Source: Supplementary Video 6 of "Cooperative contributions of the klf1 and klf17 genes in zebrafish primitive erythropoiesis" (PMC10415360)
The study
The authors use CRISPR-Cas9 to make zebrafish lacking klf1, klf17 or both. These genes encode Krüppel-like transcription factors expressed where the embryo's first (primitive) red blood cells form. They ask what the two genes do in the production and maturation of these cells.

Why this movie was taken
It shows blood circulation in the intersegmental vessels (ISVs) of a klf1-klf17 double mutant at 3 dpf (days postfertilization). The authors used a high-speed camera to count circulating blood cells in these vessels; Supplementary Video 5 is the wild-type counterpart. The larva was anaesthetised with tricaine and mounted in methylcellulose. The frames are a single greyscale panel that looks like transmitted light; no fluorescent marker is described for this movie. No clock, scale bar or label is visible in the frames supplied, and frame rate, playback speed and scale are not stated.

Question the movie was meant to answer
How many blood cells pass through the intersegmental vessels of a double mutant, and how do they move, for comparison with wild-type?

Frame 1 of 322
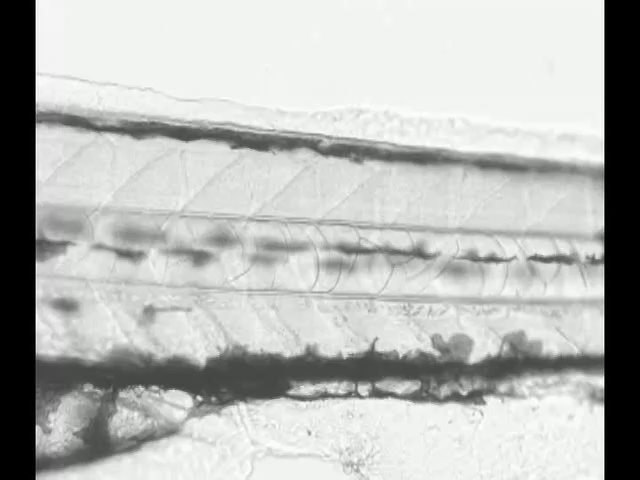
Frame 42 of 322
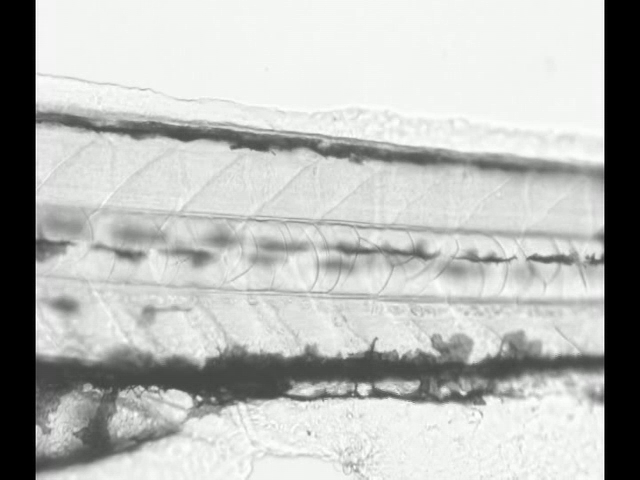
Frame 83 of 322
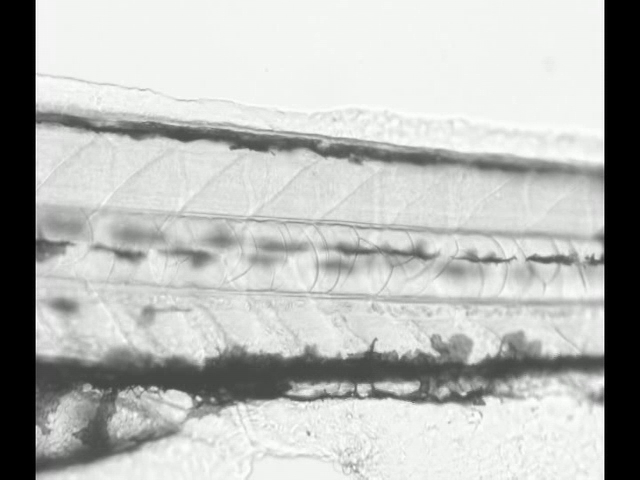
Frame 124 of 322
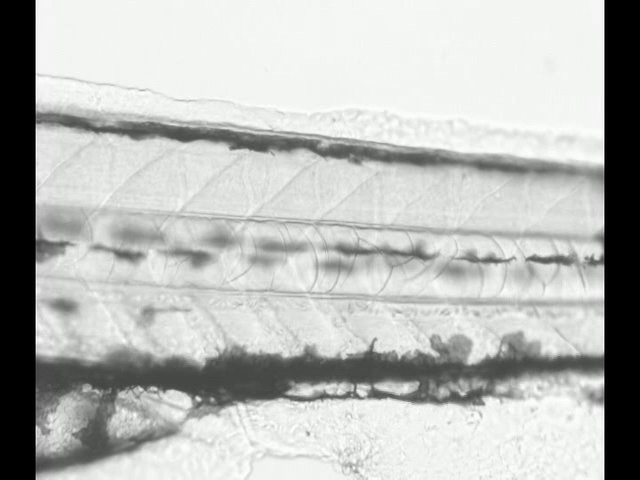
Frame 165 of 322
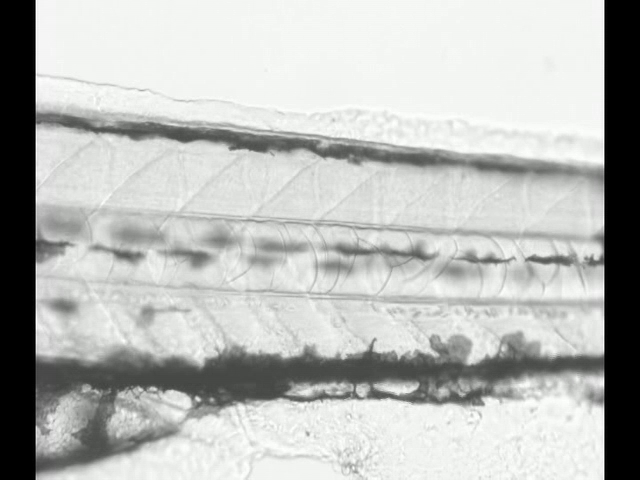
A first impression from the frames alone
The fall in intersegmental passages may be no larger than the fall in aortic flow. My counts average about 7 passages per vessel per 100 frames here and about 10 in the wild-type larva, a ratio of about 0.7. Aortic advance is about 2 segments per 12 frames against at least 3 per 11, a ratio of at most about 0.6. On these crude numbers, cells delivered per unit of aortic advance are not lower in the mutant. The passage count could therefore be measuring flow and not red-cell number. The wild-type's crowded vessels were undercounted most, and its busiest branches reached 16 against 9, so a true cell deficit remains possible.

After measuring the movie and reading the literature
Mutant vessels seem to carry fewer cells
In one mutant and one normal larva, the mutant's aortic blood moves about a third more slowly, but its small trunk vessels also hold roughly 40 to 50 per cent fewer cells per length, so slower flow alone is an unlikely reason for the low counts.

What cannot be tested here comes first: the movies hold one larva per genotype and give no plasma flux, lumen width or total cell number. The literal proposal, that passages per unit of aortic advance are not lower in the mutant, is also not excluded: I get 0.79 of wild-type, interval 0.50-1.26.

The aortic half of the observation stands. Phase-averaged tracking of cell texture gives mutant advance at 0.74, 0.73, 0.60 and 0.60 of wild-type in four of four windows, with beat periods of 12.1 and 11.3 frames.

The counts do not stand as given. Kymographs show that busy wild-type vessels pass 18-28 cells per 100 frames, so an average of 10 missed many. My count from shuffled panels is 9.2 in the mutant and 17.4 in wild-type (seven vessels each), ratio 0.53, interval 0.33-0.85; 7 of 7 mutant vessels fall below the wild-type median.

The proposed meaning, that the count reports flow and not cells, is not supported. Cells per vessel length, which do not depend on frame rate, are about half of wild-type: 0.49, or 0.46-0.63 over relative thresholds and alternative segments, again with 7 of 7 mutant vessels below the wild-type median. Dividing passages by each vessel's own cell speed leaves 0.54-0.65, with intervals below 1. Fainter mutant cells do not explain this, since wild-type footage degraded to the same contrast gave the same counts.

Evidence against my reading: choosing denser mutant segments weakens the test to p 0.05-0.08; one wild-type vessel is as sparse as the mutant's; ISV speed ratios (0.85-1.12) have wide intervals, and arterial speed may be reduced (0.67-0.83, two vessels against one). Slower or narrower vessels could admit fewer cells by plasma skimming. The paper's yolk count, about one third of wild-type at 28 hpf (Fig 3H), favours a systemic shortage, in other larvae and at an earlier stage.

The paper reports the deficit; I found no flow correction or counting interval. Fig S3's arrows map onto a busy wild-type vessel and the sparsest mutant vessel measured. That pair gives 0.11-0.19, near the plotted 0.22, against 0.53 overall. Whether only that vessel was counted is unknown.

Nearest known work: gata1 morphants kept aortic flow despite low haematocrit (PMC10721208). A slower aorta here would differ, but one fish cannot establish it. Low interest.

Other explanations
1. Slower flow alone lowers the count (first reader). For: aorta 0.60-0.74; passages per aortic advance compatible with 1; arterial ISV speed 0.67-0.83. Against: fewer cells per length, and passages per own speed below 1. About 0.07.
2. Plasma skimming: slower aortic flow or narrower ISVs admit fewer cells without a systemic shortage. For: compatible with every measurement made in this movie. Against: the yolk count (Fig 3H), at another stage and in other larvae. About 0.13.
3. Detection artefact: mutant cells are paler (about 7 against 13 grey levels). Against: degradation control. About 0.05.
4. Frame-rate difference: beat periods are close, and cells per length would not change.

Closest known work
Nearest: PMC10721208 (opened in passages): gata1 morphants at 53-57 hpf with graded low haematocrit; aortic flow rate (p = 0.86) and heart rate (p = 0.44) did not depend on haematocrit, and ISVs narrowed. Same: few red cells in trunk vessels, flow assessed separately from cell number. Differs: morpholino, earlier stage, flow maintained, whereas cell speed is lower here in one fish. PMC10415360 (source, opened): same movies, reports the cell deficit. PMC9251365 (opened in passages): measures red-cell speed and haematocrit separately in trunk vessels at 2-6 dpf; method precedent. PMC6763433 (abstract only): klf17 single mutant. Left as new: only the slower aorta in one double mutant and the vessel dependence of the count; neither is established beyond this pair.

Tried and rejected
Raw aortic kymographs aliased. A median-baseline streak counter failed in crowded wild-type vessels w4, w6, w7, w9 and was kept only for w5 and m4 (w5 spread 48-63 by position). A multi-speed matched filter overcounted everywhere: discarded. A low 35 per cent threshold gave noisy or inflated densities in m1 and w6. Blurred w2 and w4 were not scored, which removes two of three wild-type arteries; faint m1 and m3b were excluded, and restoring m1 raises the density ratio to 0.63. Aortic cell density was not measured because focus differs along the vessel.

